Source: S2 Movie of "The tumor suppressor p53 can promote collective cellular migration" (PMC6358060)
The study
The authors compare human carcinoma cells with and without the tumor suppressor p53, in two cell lines (bladder carcinoma EJ and colorectal carcinoma HCT116), and measure migration in several assays, including flat confluent cell layers and spheroids embedded in collagen.

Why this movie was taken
It is the confluent-layer assay for HCT116. Cells were seeded on a collagen-coated region of a soft polyacrylamide gel (1.2 kPa) and imaged from 24 h later. Left panel: wild-type cells (labelled HCT p53+/+). Right panel: p53-null cells (labelled HCT p53-/-). Both are phase contrast images, with no fluorescent marker; grey levels reflect optical contrast, not a protein. Images were taken every 10 min; the printed clock runs from 00:00 to 24:00 (hours:minutes), 145 frames. Scale bar 50 µm in each panel. The authors used such phase images to compute cell velocities and displacements by optical flow.

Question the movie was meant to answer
How do cells move within a confluent layer over a day, and does this differ between the two genotypes?

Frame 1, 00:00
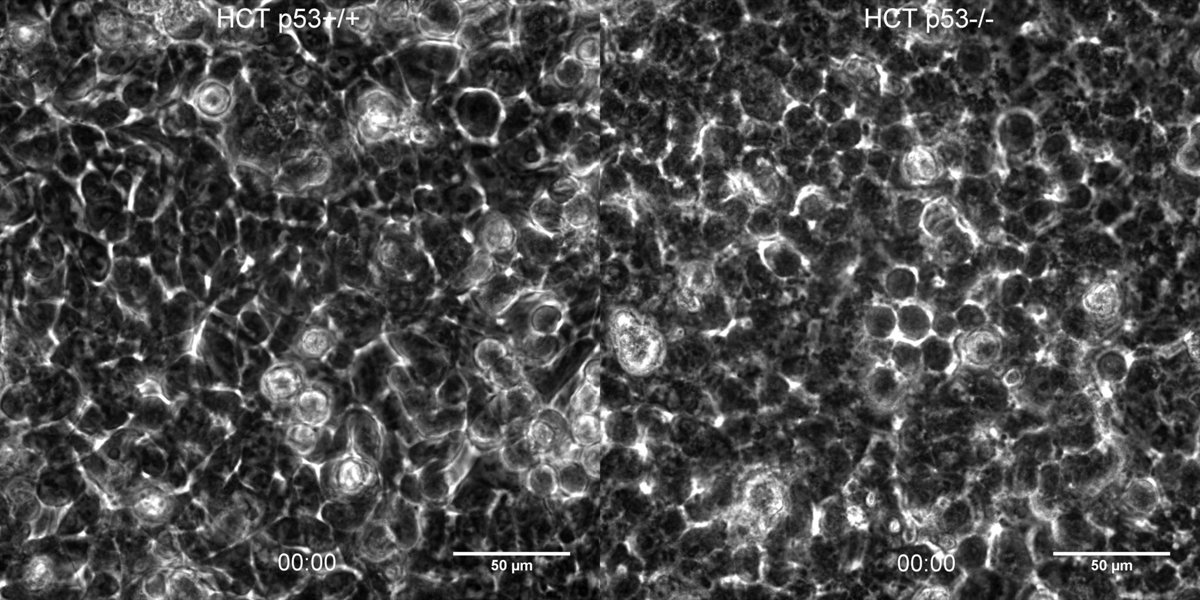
Both panels show a closed sheet of HCT116 colorectal carcinoma cells, an epithelial line whose cells normally grip one another through cadherin junctions and hold the collagen-coated gel through integrins. To move in such a crowd, a cell must push out protrusions, contract its actomyosin and exchange neighbours, so motion depends on crowding and adhesion as well as on each cell's own motor activity. p53 is best known for halting division or triggering death after damage, but in other cells its loss also alters Rho-family signalling, and with it contractility and protrusion. The experiment asks whether removing p53 changes movement when no free edge invites cells forward.

A day after seeding, both layers are already confluent, with no cell-free gaps to migrate into. The wild-type cells vary in shape, many of them angular or stretched between neighbours, which suggests spreading and tension along contacts. The p53-null cells look more uniformly small and rounded, as if packed tightly or less spread, though local density could explain this as well as genotype. Bright, round cells sit in or on both sheets; they could be dividing, dying, extruded or never incorporated, and only their later behaviour can tell. One frame says nothing yet about speed.

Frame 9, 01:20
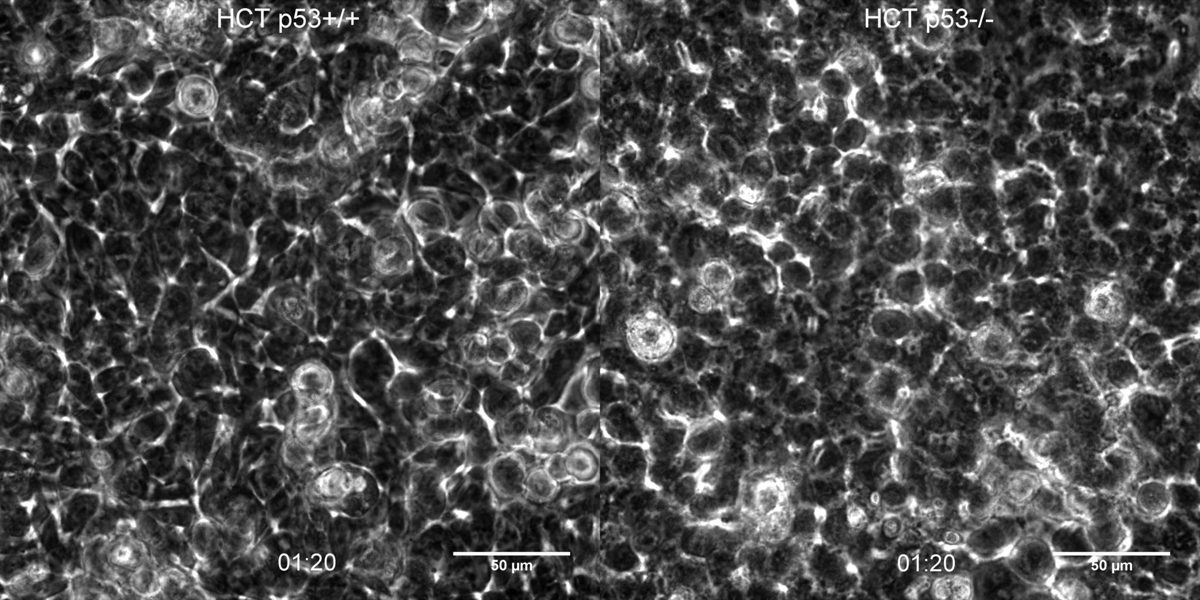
Both sheets are fluid though closed: within 80 minutes cells change shape and contacts and shift position without opening a gap. The wild-type layer keeps exchanging rounded outlines for taut, stretched ones, probably as actomyosin pulls on junctions and neighbours slide past. The p53-null cells also rearrange their borders but stay compact. Neither sheet shows an obvious common direction, but they differ in pace: local displacement over 10 minutes averages about 6.5 µm/h in the wild-type layer and 4.2 µm/h in the p53-null layer. With one field each, density or cell height could contribute as well as genotype.

Division probably adds to the wild-type movement. A large, sharply outlined round cell, typical of mitotic rounding, is present through 00:10, and by 00:50 smaller cells occupy its place, probably its daughters among neighbours. A similar large round cell appears in the p53-null layer by 00:30, though its fate is less clear.

Several bright round cells persist throughout in both genotypes, shifting by up to about a cell diameter. That is long for mitosis, so they are more likely loosely attached, extruded or dying cells carried by the layer below.

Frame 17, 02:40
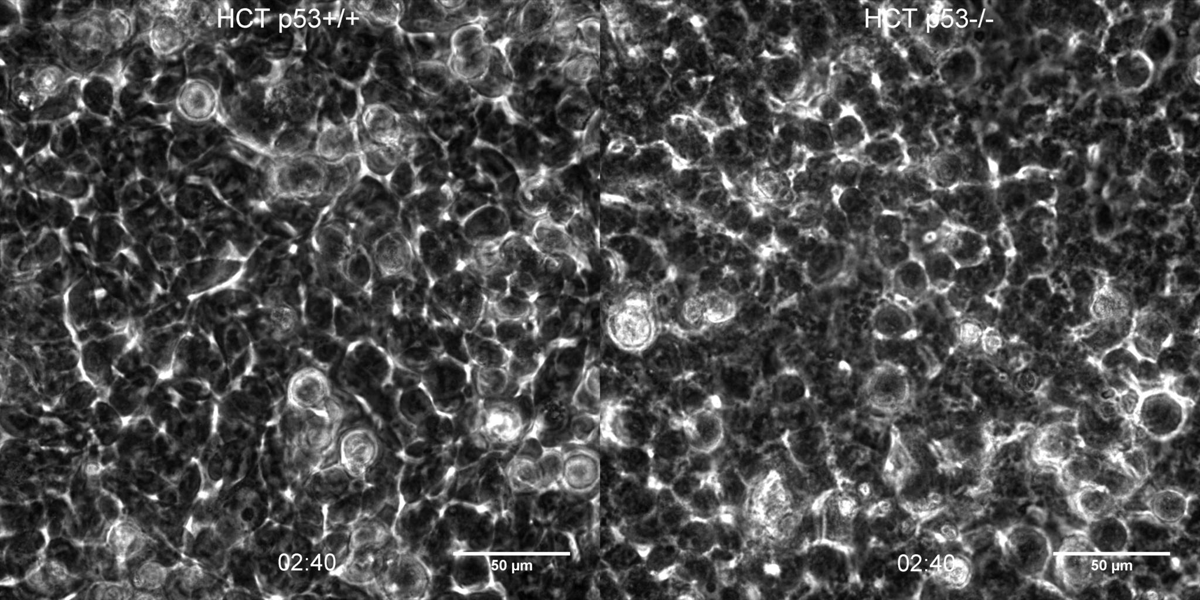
Both sheets keep remodelling without gaining an obvious common direction. In the wild-type layer, much of the activity is local: borders beneath and around the round cells are redrawn from frame to frame, yet several of those round cells, and a large angular cell among them, end close to where they began. Such motion suggests cells deforming and jostling within a cage of neighbours, probably through fluctuating actomyosin tension, with little net travel.

In the p53-null layer, one persistent bright round cell drifts about 10 µm, mostly after 01:50, while a nearby bright pair moves about as far in a different direction. That argues against uniform drift of the field, but cells on top need not report the sheet's speed.

Rounding continues in both genotypes. A wild-type cell becomes compact and very bright by 02:10 and stays so, perhaps dying or being extruded. A large, sharply outlined p53-null cell stands out by 02:30, consistent with mitotic rounding, though no division is visible yet.

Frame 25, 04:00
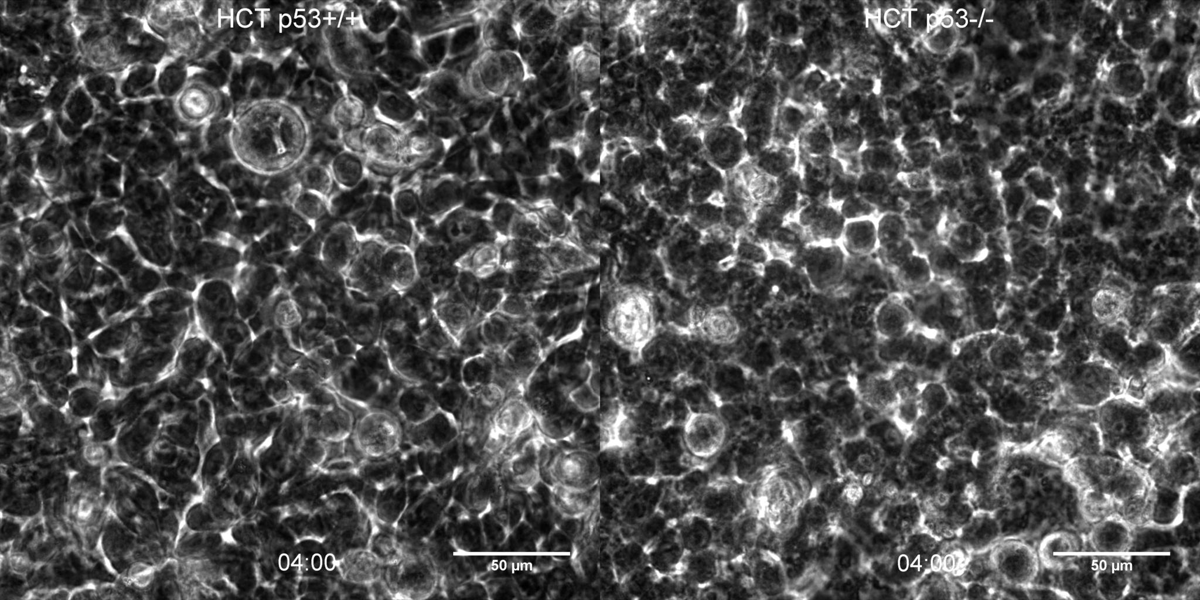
Cell division now stirs the wild-type sheet on top of the ongoing jostling. Where a broad, spread region lay, one very large cell, about 30 µm across, has a sharp round outline by 03:30, probably by stiffening its cortex and releasing adhesions for mitosis. A bar-like structure inside is consistent with a metaphase plate, and the size suggests a polyploid cell, but neither is proven without a DNA label. It has not divided by 04:00. Around it, wild-type borders keep reforming, and long, taut ones appear by 03:50, probably as tension runs through several neighbours.

The very bright wild-type cell I called possibly dying has dimmed by 04:00, so respreading or a change of height is also possible.

Among p53-null cells, the large round cell seen at 02:30 is no longer distinct and no daughters can be identified. Neighbours nearby change outline strongly, while the brightest round cell and another further down stay almost in place, so remodelling there is local rather than a shared flow.

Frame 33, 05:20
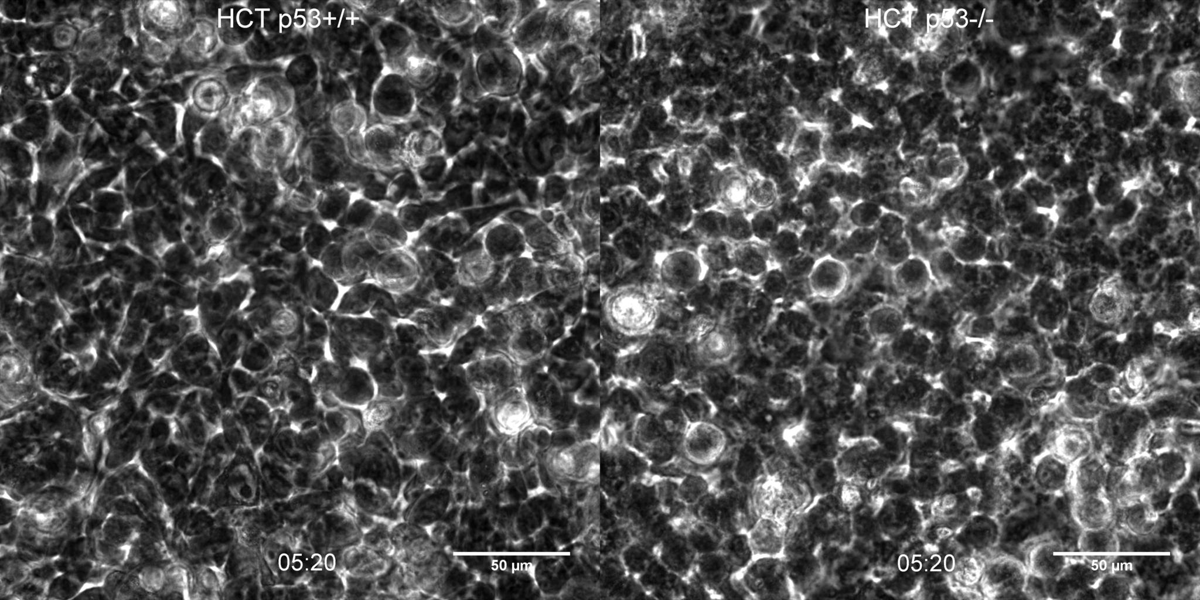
The giant wild-type cell most likely leaves mitosis here, and may attempt to divide into more than two. It stays round, about 32 µm across, until 05:00, some 90 minutes after it finished rounding, which is long for a normal division. The internal bar gives way to a central dark area with a wedge-like notch, perhaps a plate turned toward us or a branched one. Within the next 10 minutes the single outline breaks into several lobes, and by 05:20 roughly three rounded bodies sit there. A multipolar exit by a polyploid cell would explain both the delay and the lobes; violent blebbing or death remains possible. In other work, about 29% of induced tetraploid HCT116 cells divided multipolarly (PMC3208627), so either a bipolar or a multipolar attempt is plausible. Nearby cells reshape strongly but show no shared flow.

In the p53-null layer, at least two cells become sharply round by 04:50 and remain so, consistent with mitotic entry. The brightest round cell hardly moves, while its smaller neighbour shifts about 9 µm, so motion there also remains local.

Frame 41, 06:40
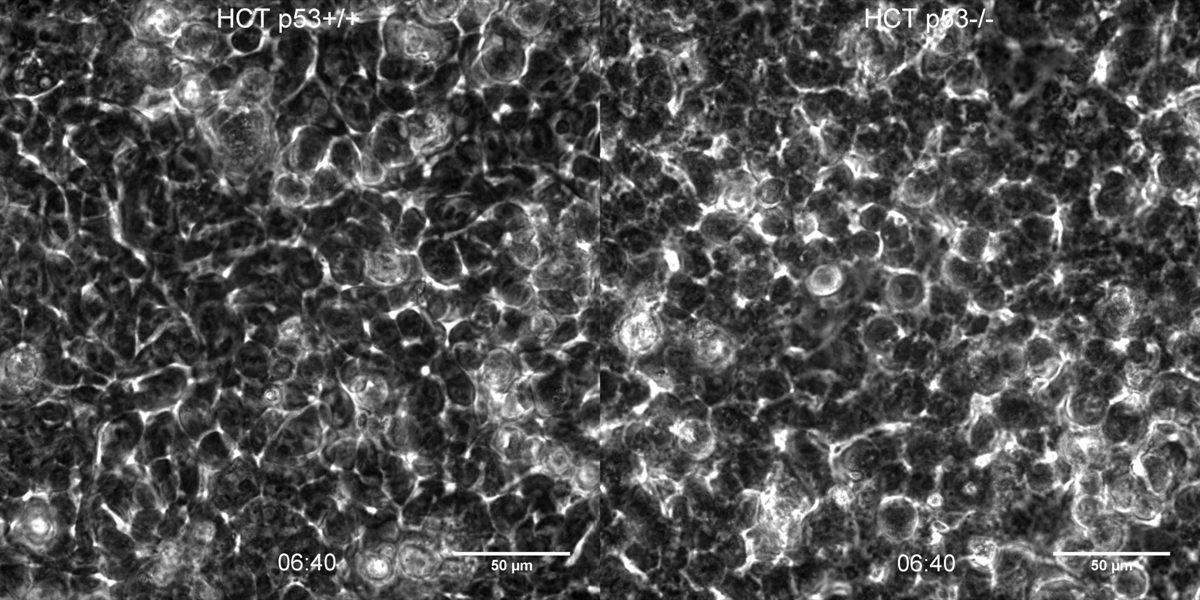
The giant wild-type cell's lobes seem to come back together instead of parting as daughters. At 05:30 a bright irregular body and a smooth round one lie side by side where it stood. By 06:10 both sit inside one enlarged, granular outline still crossed by internal borders, and by 06:40 it is a broader, flatter body roughly 30 µm across. Furrows that begin and then regress would leave one large, probably multinucleate cell; daughters respreading on top of one another could look similar without a membrane or DNA label.

The rest of the wild-type sheet keeps reshaping quickly without a shared flow. In mid-layer one bright round body moves only about 6 µm, probably above its neighbours. A cell near the granular body looks smoothly round at 06:30 but changes shape by 06:40, so not every rounding need be mitotic.

In the p53-null layer, one of the round cells noted earlier shrinks from about 15 to 11 µm and becomes much brighter by 06:40 after nearly two hours. A failed or delayed mitosis, detachment or death would fit; its neighbour remains round. The brightest round cell drifts about 8 µm while others barely move, again arguing for local motion.

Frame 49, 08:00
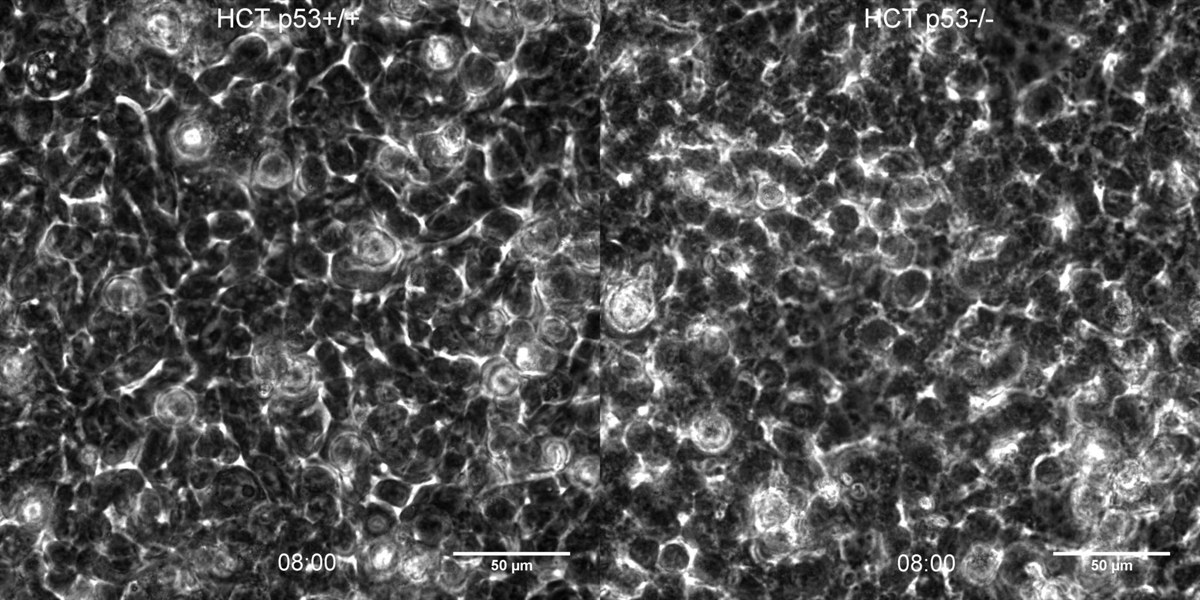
Wild-type cells are now changing height as much as position, and several rise or round up above a sheet that stays closed. In mid-layer, the bright body tapers briefly at 07:10, then becomes a ringed sphere that hardly travels through 08:00, with a crescent-shaped neighbour curving around it. It may be squeezed upward by crowding or partly wrapped by that neighbour; one focal plane cannot tell. Nearby, another cell is sharply round by 07:10 with a faint internal band, yet loses that outline by 07:30, quick enough for the end of mitosis, although no daughters can be followed. The giant cell's granular body has lost its internal borders by 06:50, leaving a single outline about 32 µm across that thins and dims after 07:30. That supports regressed furrows and respreading as one large cell.

In the p53-null layer, the small bright cell fades between 06:50 and 07:10, leaving a faint outline and no pair of daughters. After its shrinkage, death or extrusion is more likely than division, though sinking back is possible. Two persistent bright round cells each drift about 10 µm in different directions. Remodelling in both genotypes still looks local rather than collective, and the wild-type layer is the livelier one, at about 6.1 against 4.0 µm/h.

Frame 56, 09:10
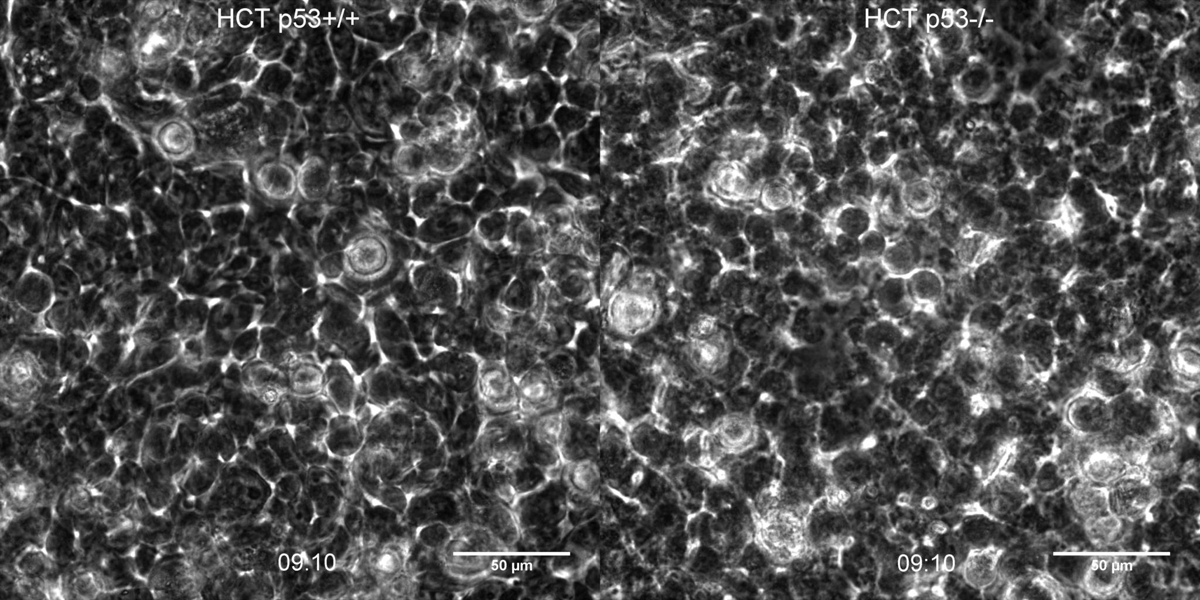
Cells in both sheets keep rising and rounding, so layers of different height now move partly independently. In the wild-type layer, the ringed sphere trails a long, taut strand from 08:20, then becomes a cleaner round body by 09:10 after travelling only a few micrometres. The strand may be a stretched neighbour letting go, which would favour squeezing out over wrapping, but one focal plane cannot decide. Two bright wild-type cells swing around each other until they lie side by side, a local exchange without shared flow. Another round cell gains a round partner by 08:50; because it does not shrink, a neighbour rounding up is as likely as division.

In the p53-null layer, a bright body with a small bud emerges by 08:20 and stays, consistent with extrusion or blebbing. A sharply round cell gives way to two smaller adjoining ones by 09:10, possibly daughters. One persistent round cell drifts about 10 µm while the brightest barely moves, so motion there is still local.

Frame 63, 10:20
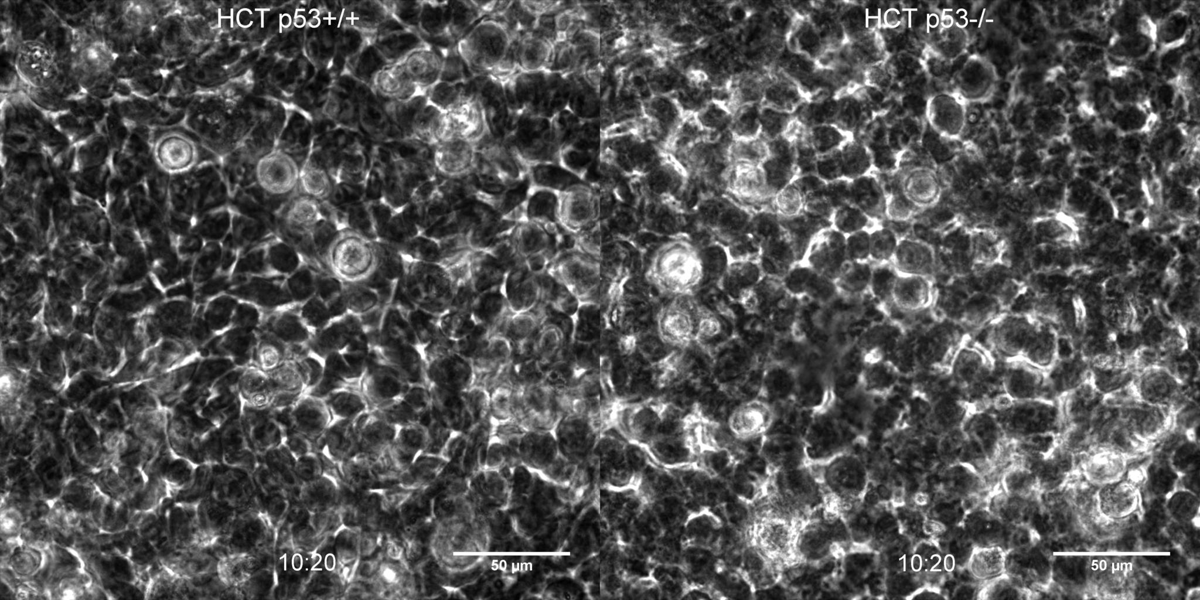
Round cells above the sheets can travel in bursts, so some earlier "caging" was temporary. The brightest p53-null round cell, long nearly stationary, moves about 20 µm between 09:40 and 10:00, then only a few more by 10:20. Other round cells in that layer do not follow, which rules out a field shift. Release of a last adhesion, or a push from rearranging cells below, would explain such a jump better than steady crawling. The nearby p53-null body smears out at 10:00, then is round again beside its small bud by 10:20. Because the body moves while the bud barely shifts, two separate, loosely attached bodies now seem as likely as one blebbing cell.

In the wild-type layer, the rounded partner of a bright cell gives way between 10:10 and 10:20 to two smaller adjoining bodies, probably daughters. That favours a neighbour rounding for mitosis when this partner appeared. A side-by-side wild-type pair loses its sharp outlines by 10:10, consistent with respreading or a change of height.

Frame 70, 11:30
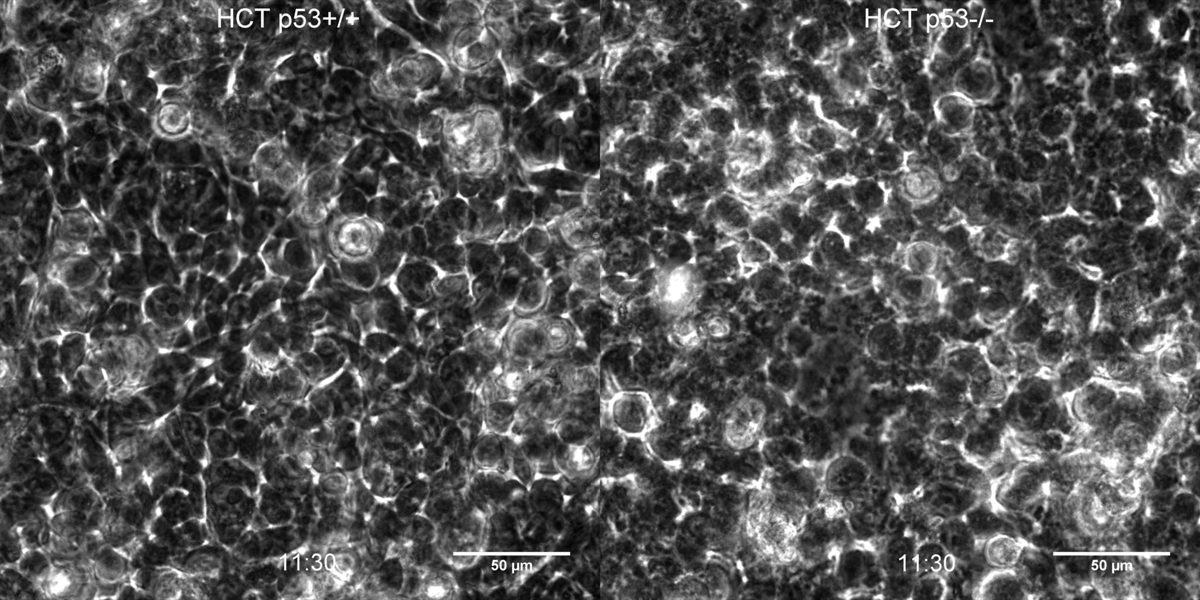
Bursty movement of round cells is not confined to the p53-null layer. One bright wild-type round cell stays almost in place until 11:10, then travels about 14 µm in 20 minutes. Its nearest bright counterpart barely moves in that time, which excludes a field shift and points to local release or pushing. Between 10:40 and 11:00 another wild-type round cell gives way to smaller adjoining bodies, whose outlines soften by 11:30. It had been round for about three hours, far longer than a usual mitosis, so a delayed division followed by respreading is possible, but breakdown or a simple change of height would also fit.

In the p53-null layer, the brightest round cell alternates between sharp and blurred, then ends elongated after drifting about 9 µm, so it is probably rocking or changing height on a loose attachment. The body below it smears and ends much smaller beside its little partner, consistent with shrinkage, fragmentation or partial loss. Further down, a long curved contact breaks up by 11:00 and a cell takes on a polygonal border that persists, which suggests junctional remodelling. Neither sheet shows shared flow.

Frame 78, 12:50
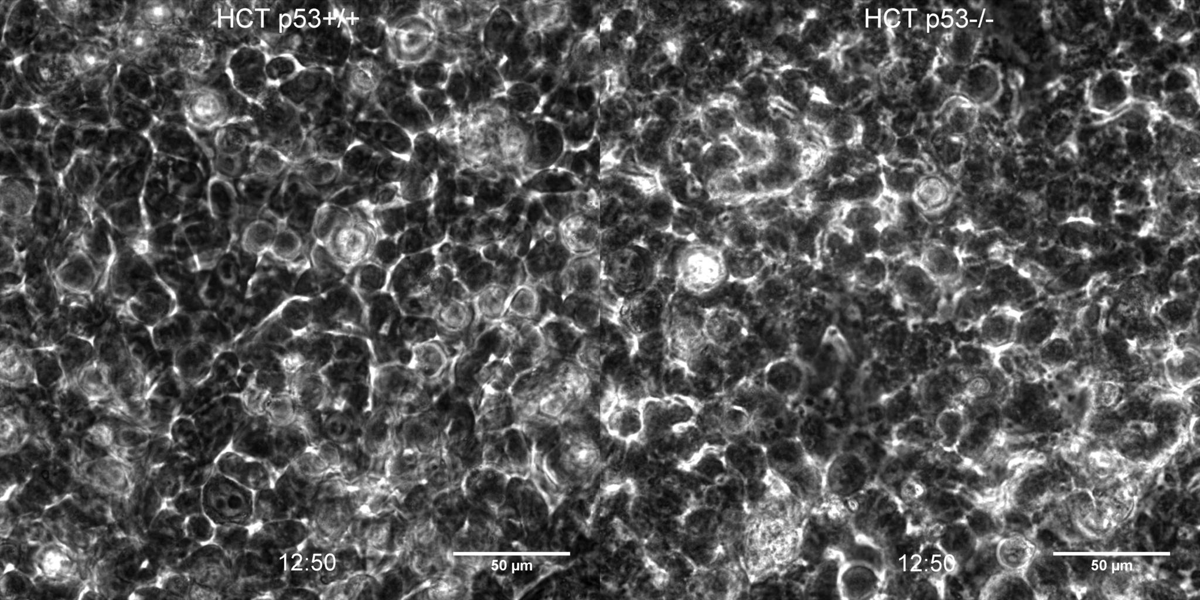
The brightest p53-null round cell now behaves as if tethered. It moves about 10 µm by 11:40, returns close to its starting point by 12:20, then swings out about 14 µm again by 12:50. This strengthens the loose-attachment reading, since travel with persistent polarity should not reverse this way; pushing by cells below could do the same. Junctions there can hold, then yield quickly: the polygonal outline lasts until 12:40 but is shrunken and irregular ten minutes later, probably as contacts give way under tension.

In the wild-type layer, one round cell drifts steadily about 14 µm while the bright one nearby barely moves, so motion remains local. A round neighbour of that bright cell gives way to two adjoining bodies by 12:50, probably daughters. A broad cell with dark, nucleolus-like spots stays put from 12:00 as its border sharpens, consistent with a flat interphase cell held by its neighbours. A granular cluster of raised cells, separate from the giant cell's site, disperses after being compact and bright, consistent with respreading or breakdown.

